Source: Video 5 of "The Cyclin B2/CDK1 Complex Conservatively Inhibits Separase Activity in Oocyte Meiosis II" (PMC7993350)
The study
The authors ask whether cyclin B2, a partner of the kinase CDK1, affects separase (the protease that cleaves cohesin) and sister chromatids in the second meiotic division of mouse oocytes. They inject mRNAs into metaphase II oocytes from ICR mice and activate them without sperm, using strontium chloride in calcium-free medium.

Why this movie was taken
It is the control, an oocyte given separase sensor mRNA (200 ng/µl) 2 h before activation, without the stable cyclin B2 used in the comparison group. The sensor is a fluorescent reporter of separase activity that includes mCherry (red); a colour change towards mCherry alone reports cleavage. The paper does not name the other fluorophore; the frames show green and red overlaid, with overlap yellow. Single panel, live confocal imaging (30 z-slices, 2 µm apart). The printed clock runs from 0 to about 4 h 58 min over 55 frames, about 5.5 min apart on average. Scale bar 20 µm.

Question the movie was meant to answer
Does the sensor signal change in colour or arrangement after activation, and if so when and where?

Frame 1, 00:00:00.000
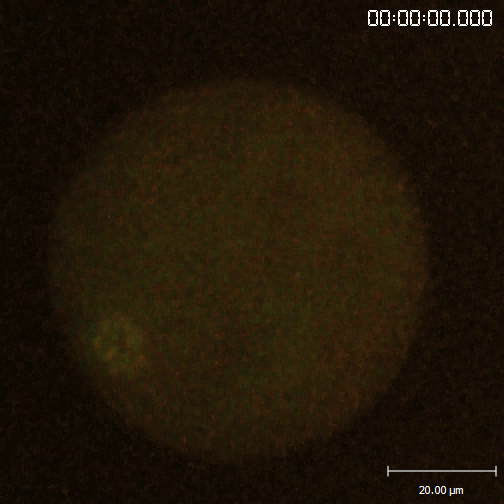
A mouse oocyte is held at metaphase II, the arrest in which an egg waits for sperm. High CDK1 activity maintains that state, while securin and CDK1–cyclin B can each restrain separase, so cohesin at the centromeres still holds sister chromatids in pairs on a spindle beneath the cortex. Strontium stands in for sperm by triggering calcium release. Calcium normally turns on the APC/C, which marks securin and cyclin B for destruction. Freed separase then cuts cohesin, sisters part, and one set leaves in the second polar body. The sensor tests when separase becomes active: in widely used designs, a histone anchors mCherry to chromatin and a cohesin-derived cleavable linker joins it to a second fluorophore, so cutting leaves only mCherry on the chromosomes.

At clock zero, the sensor appears intact. Both fluorophores overlap on a cluster about 10 µm across close to the cortex, probably the metaphase II chromosomes, whose ring with a dimmer centre suggests a plate viewed nearly end-on. The chromosomes have not split into two groups, and the round, roughly 70 µm cell shows no polar body bulge. The cytoplasm also carries faint signal, probably unbound sensor plus autofluorescence. The chromosomal signal is weak, probably because translation from the injected mRNA is still early, so small colour shifts would be hard to judge yet.

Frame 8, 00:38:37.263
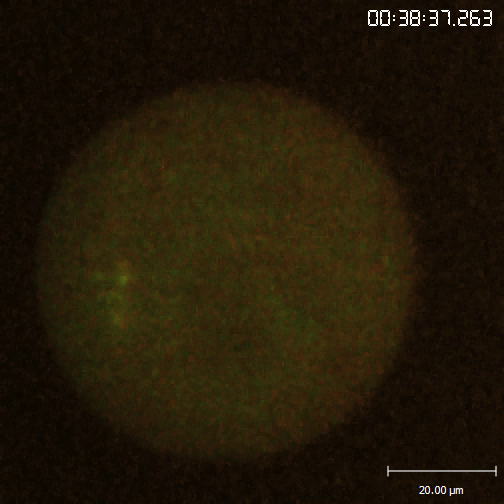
The oocyte still appears to be in metaphase, with no sign yet that separase has been freed. Its chromosomes have gone from an open ring to a narrow bar roughly 13 µm long and a few micrometres wide, gradually over half an hour. That fits one intact plate turning from face-on to edge-on, with the spindle axis now lying closer to the image plane. The chromosomes also shifted about 10 µm, so either the whole egg rolled or the spindle turned within it; the faint, nearly uniform cytoplasm offers few landmarks to decide. In mouse eggs, spindle rotation typically accompanies or follows anaphase onset, but no two parted sets or polar body bulge are visible here.

Both sensor fluorophores remain together on the bar, with no shift toward mCherry alone, so the linker is probably still largely uncut. The cytoplasm has become slightly brighter, probably because the injected mRNA is still being translated.

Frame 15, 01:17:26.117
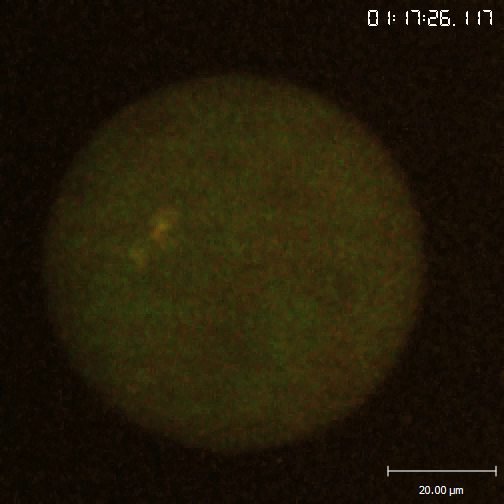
The oocyte probably remains in metaphase II, although the sensor balance on its chromosomes has begun to lean toward mCherry. Until about 44 minutes the chromosomes carry both fluorophores in steady proportion. Between about 50 and 77 minutes the share of the second fluorophore falls to roughly half or less. Much of that change is a gain rather than a loss: mCherry stands out about one and a half times more strongly as the chromosomes gather into two compact, unequal clumps, while the second fluorophore on them drops only a little from an already weak level. Early cleavage of some sensor is possible. Closer packing in the focal plane would raise mCherry, but should raise both fluorophores, and slow mCherry maturation should also have shifted the cytoplasm, which instead gains mainly the second fluorophore.

The clumps lie only about 7 µm apart, barely separate further over 11 minutes, and line up roughly along the earlier bar, so a tilted plate with a gap fits better than parting sister sets. The chromosomes lie about 15 µm from the visible edge, a few micrometres deeper than before, perhaps because the egg or spindle rotated. No polar body bulge has formed. The irregular patch at 55 minutes also makes the earlier edge-on plate reading less secure.

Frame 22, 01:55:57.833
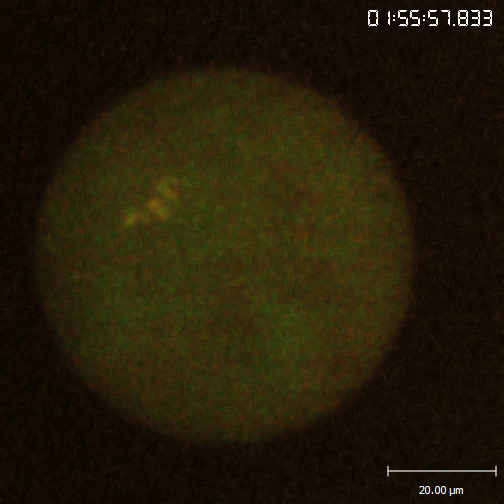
The oocyte probably remains in metaphase II. The two clumps do not move apart as sister sets would in anaphase. Chromosomes instead fill the gap between them, and by 116 minutes they form a single uneven row about 13 µm long, near its earlier length. Several chromosome groups can now be distinguished, one of them loop-shaped. This fits a tilted or edge-on plate whose sisters are still joined, although the resolution is too low to show cohesion directly.

The lean toward mCherry lasts through the whole interval, strongest at about 1 h 34–39 min and slightly weaker by 116 minutes, but some of the second fluorophore stays on the row throughout. A shift that persists for 40 minutes or more without sisters parting could mean limited cleavage, or mCherry maturing on chromatin faster than new sensor arrives; this oocyte cannot separate these. Securin or CDK1–cyclin B may still be holding most separase in check. The row has moved several micrometres around the cell, and the mottling of the cytoplasm turns the same way, which suggests that the whole egg rotated slightly. No polar body bulge has formed.

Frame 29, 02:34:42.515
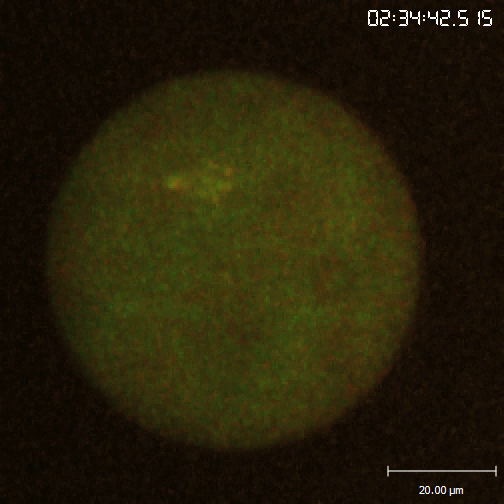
The oocyte still shows no clear anaphase II, and separase has probably not yet cut most of the sensor. Both fluorophores remain together on the chromosomes, and the balance, if anything, drifts away from mCherry alone. The cytoplasm has brightened slightly in both fluorophores, so continued translation may be adding fresh intact sensor and could mask weak cleavage.

The chromosome row swung roughly 30° around the cell and its long axis turned by a similar amount, while its depth below the visible edge barely changed. This coordinated movement fits a rolling egg, or a spindle sliding along the cortex, better than sisters being pulled apart.

From about 2 h 24 min, the row broadens into a looser, fan-shaped group several micrometres wide, with one compact end. The plate is probably tilting towards face-on, though loosening alignment or early sister separation is possible. No two parallel sets or polar body bulge support anaphase yet.

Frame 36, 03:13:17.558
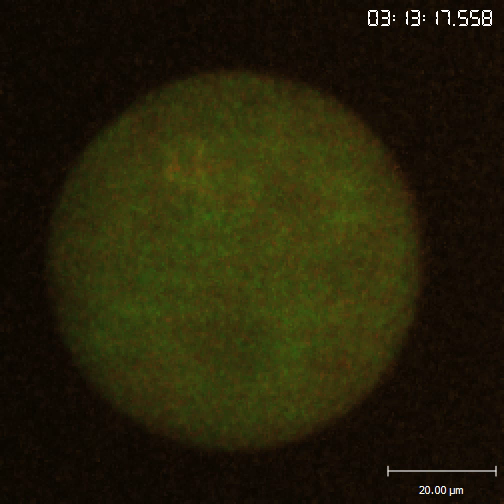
Separase has very probably become active, late in this interval. Until about 2 h 57 min the chromosomes keep both fluorophores, and at 2 h 46–57 min the second one is as strong on them, relative to mCherry, as at any time so far. At 3 h 02 min it drops by more than half, by 3 h 07 min it barely exceeds the cytoplasm except at the compact end, and by 3 h 13 min it no longer stands out. mCherry on the chromosomes holds steady during the first ten minutes of this fall, so loss of focus cannot explain it; linker cleavage can. Dimming at 3 h 13 min is probably partly defocus. The cytoplasm gains the second fluorophore only slowly, as it has all along, so its level does not report release from chromatin. The fall is sharper than the change at 66 minutes, which came mainly from a gain of mCherry, but it must persist to be convincing.

The chromosomes also rearrange: at 3 h 07 min the compact end lengthens into a slanted bar beside the broader patch, possibly parting sister sets. By 3 h 13 min only short, faint streaks remain, a few micrometres closer to the visible edge, so anaphase II is plausible but unproven. No polar body bulge shows. If strontium was added well after clock zero, which the background leaves open, the long wait would be partly unactivated arrest.

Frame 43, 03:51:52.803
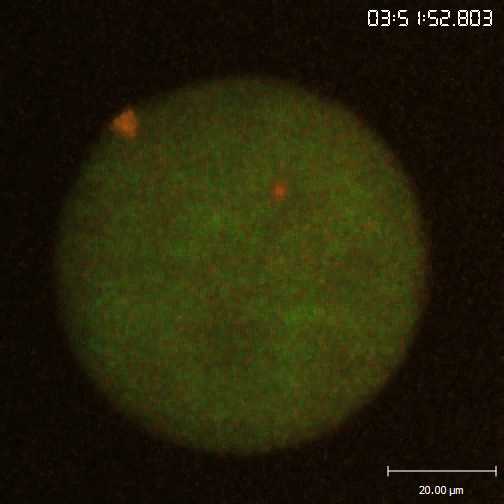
Separase has been active, and the oocyte has very probably gone through anaphase II. The loss of the second fluorophore that began at 3 h 02 min now persists: at 3 h 19 min only one bright spot in a ragged ring of chromosomes still carries it, from 3 h 24 min the ring holds less of it than the surrounding cytoplasm, and mCherry dominates through 3 h 52 min while the cytoplasm stays mixed. The main switch therefore falls at about 3 h 02–13 min, with the last visible remnant gone by about 3 h 24 min, as expected if cleavage releases the other fluorophore from chromatin.

The chromosomes in view also travel outward, from about 14 µm below the visible edge at 3 h 13 min to about 3 µm by 3 h 30 min, where they pack against the cortex. In other mouse eggs the spindle turns perpendicular to the cortex after anaphase II begins (PMC8448345), which would carry one set outward like this. By 3 h 35 min a second, smaller mCherry-rich mass is visible deep in the cytoplasm, about 31 µm from the cortical one, and it keeps that distance while becoming more compact. They are probably the two sister sets, one bound for the second polar body and one retained, although their actual parting was not caught, probably because the retained set lay out of focus. Without a membrane label, polar body closure cannot be judged.

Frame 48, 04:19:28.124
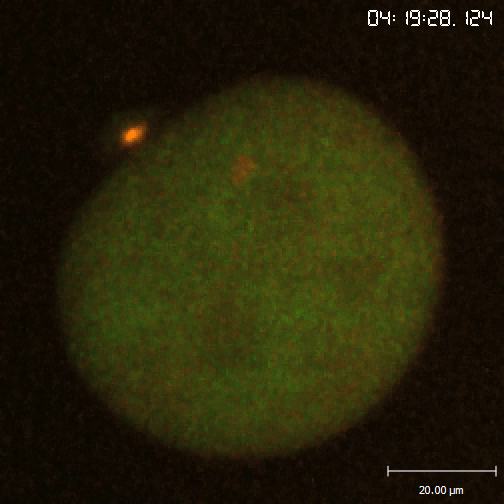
The oocyte is now extruding its second polar body, which strengthens the case that anaphase II has happened. From about 4 h 03 min the cortical sister set lies just outside the egg's main outline, and by 4 h 19 min a faint pocket of cytoplasmic sensor surrounds it. The adjacent egg surface flattens, probably as the small body settles against it beneath the zona; final abscission cannot be judged without a membrane label. The expelled set becomes smaller and brighter, fitting tightly packed chromatin, though coming into focus could add brightness.

The retained set does the opposite, spreading from about 3 µm to 5–6 µm while dimming. That may be early decondensation towards a pronucleus, but a tilt or focus change could look similar, and no nuclear outline shows. It also drifts towards the polar body, cutting their separation from about 31 to 21 µm, perhaps through cytoplasmic flow or egg rotation.

Both sets remain mCherry-dominated, so most chromatin-bound sensor stays cleaved.

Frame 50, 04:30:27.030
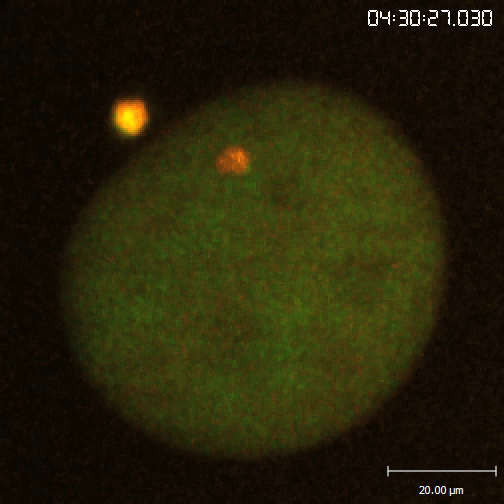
The two sister sets are probably leaving the condensed state and beginning to rebuild nuclei about an hour after anaphase. The polar body set grows from a small bar to a round mass about 6.5 µm across. The retained set rounds from a ragged patch to about 6 by 5 µm and brightens, so its earlier dimming was probably partly tilt or focus. Falling CDK1 activity would allow chromatin to loosen and envelopes to form; mouse second polar bodies commonly form nuclei too.

The polar body chromatin now carries strong signal from both fluorophores, while the faint cytoplasmic pocket around it fades. New or leftover intact sensor may be entering the nucleus and binding chromatin, where separase is low or shut out. Focus and mCherry saturation could exaggerate the shift, so it does not undo the earlier cleavage. The retained set stays mCherry-dominated. The sets remain about 21 µm apart, so their approach has nearly stopped.

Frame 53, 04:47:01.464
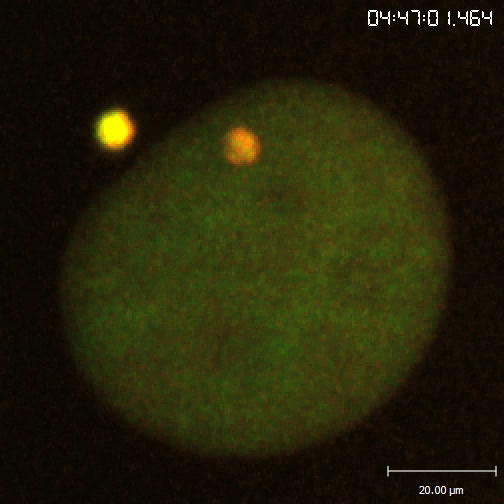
Both sister sets are probably now forming nuclei, and the egg's own set is following the polar body's. The retained chromatin rounds from about 6 by 5 µm to a smooth-edged disc nearly 7 µm across with a mottled interior, as expected if a pronuclear envelope is assembling around loosening chromatin. The polar body set changes less, reaching about 7 µm.

The second fluorophore keeps rising in both, quickly in the polar body between 4 h 30 and 4 h 36 min and gradually in the egg's set, which still leans toward mCherry. The two rises differ in kind. In the polar body the second fluorophore reaches many times the level of the little cytoplasm around it, so it is being concentrated there, probably by nuclear import and binding. In the egg's set it only climbs from almost absent to roughly the level of nearby cytoplasm, so the freed fragment entering a new nucleus would explain it as well as newly loaded intact sensor. Either way this is not reversal of the cut, and cohesin lost at anaphase would not return.

The sets lie about 20 µm apart at 4 h 36 min and about 23 µm by the end, so their approach has given way to a slow parting.

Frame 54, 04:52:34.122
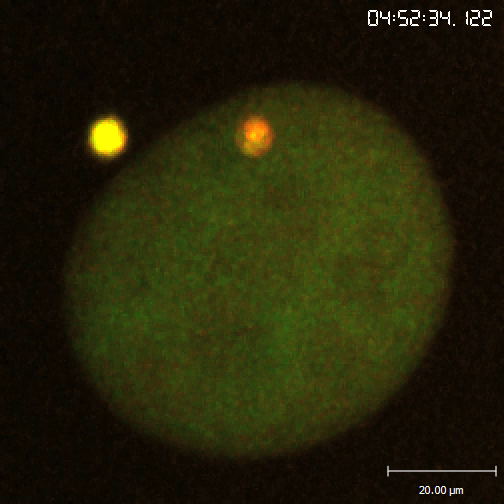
The egg's own chromatin is probably reorganising inside a forming pronucleus, with little further growth. The set stays about 7 to 8 µm across, but its even mottling gives way to a brighter, mCherry-rich core on the side nearer the cortex, with dimmer material around it and one patch holding more of the second fluorophore. Dense chromatin inside looser nuclear contents could produce this, as could a nucleus turning through focus; the two channels may also be slightly offset if the set moved between exposures.

The second fluorophore shows no clear further gain there, so sensor recovery in the egg's set has probably slowed. The polar body set stays near 7 µm and too saturated to reveal further loading.

The sets part from about 23 to 27 µm, sliding in opposite directions along the cortex. Anaphase is over, so egg rotation beneath the polar body or cytoplasmic flow is likelier than spindle force.

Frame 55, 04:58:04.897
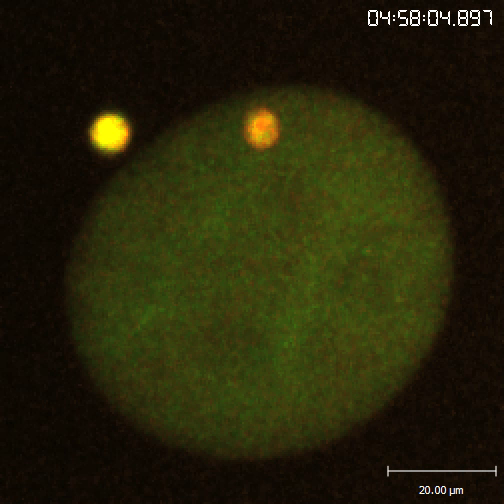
The egg and its polar body end the movie with two compact nuclei probably still forming, and little changes in this last step. The egg's chromatin stays about 6.5 by 7.5 µm and lies roughly 1 µm closer to the cortex, with no move toward the cell centre. Mouse pronuclei typically swell much larger, so this one is probably at an early stage.

The second fluorophore now spreads more evenly through the egg's set, softening the contrast with its mCherry-rich core. The earlier core-and-rim pattern was therefore probably partly a passing effect of focus or channel offset. Its level there now about matches the nearby cytoplasm, so slow entry of intact sensor or of the freed fragment may be continuing. The polar body set remains about 7 µm and saturated. The sets lie about 28 µm apart, so their drift has nearly stopped.

Overall, the chromosomes lose the second fluorophore at about 3 h 02–13 min and stay mCherry-dominated, followed by movement of one set to the cortex, two separated sets and polar body extrusion, as expected if separase was freed. The second fluorophore later rises again in both nuclei, far above the cytoplasm only in the polar body.

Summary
In a metaphase II egg, securin and CDK1–cyclin B can restrain separase, so cohesin keeps sister chromatids paired. Activation normally triggers destruction of securin and cyclin B, and freed separase cuts cohesin and, here, the sensor. For about 3 h this oocyte probably stays in metaphase II: its chromosomes remain one group, turning and shifting as the egg rotates, and carry both fluorophores. A partial lean toward mCherry from about 1 h to 2 h, mostly a gain of mCherry, fades again by about 2 h 46 min. At about 3 h 02–13 min the second fluorophore drops off the chromosomes, and mCherry then stays dominant. By 3 h 30 min the chromosomes in view have moved from about 14 µm to about 3 µm below the egg's edge. By 3 h 35 min a second chromatin mass is visible about 31 µm away, so anaphase II very probably occurred, although the parting itself was not caught. From about 4 h 03 min one set lies outside the egg's outline, in the second polar body. By 4 h 30 min both sets are rounding, probably into nuclei, and the second fluorophore rises in both by the end at 4 h 58 min.

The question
Yes, the sensor signal changes in both balance and arrangement, and the movie answers this partly. Chromosomes carry both fluorophores from 0 to 2 h 57 min, in varying proportion. The second fluorophore then falls to the cytoplasmic level by about 3 h 07–13 min while mCherry at first holds steady, and is lower than in the cytoplasm from 3 h 24 min; both separated sets are mCherry-dominated at 3 h 52 min. The change is on chromatin, as expected from separase cleavage, and comes shortly before one set moves to the cortex. In the companion recording, presumably the stable cyclin B2 oocyte on a nearly identical clock, the chromosomes keep both fluorophores in one group throughout. Weak signal limits the onset to within about two frames. Time since strontium is unknown, and one oocyte without a non-cleavable sensor cannot prove that separase did the cutting.

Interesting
First, the second fluorophore rises on chromatin after anaphase, sooner and far more strongly in the polar body. There it is concentrated many times above the nearby cytoplasm; in the egg's set it only reaches about the cytoplasmic level. Intact sensor may enter new nuclei once separase is low or excluded, or the freed fragment may be imported. The rise is clear, its cause uncertain. Blocking translation or nuclear import after anaphase, and comparing a non-cleavable sensor, would test this.

Second, the egg's own set lies about 18 µm below the visible edge at 3 h 52 min but only about 6–7 µm below it at the end. Cytoplasmic flow, actin or egg rotation could bring it there. I am moderately sure it moves; full 3D tracking with a cortex marker and actin inhibition would test how.

Third, the chromosomes lean toward mCherry for about an hour before anaphase without parting, then recover. Limited early cleavage followed by loading of fresh sensor, or slow mCherry maturation, could do this. The companion recording shows no matching lean, so a fault shared by both recordings is unlikely, but the signal is weak. A non-cleavable sensor imaged in the same way would test it.

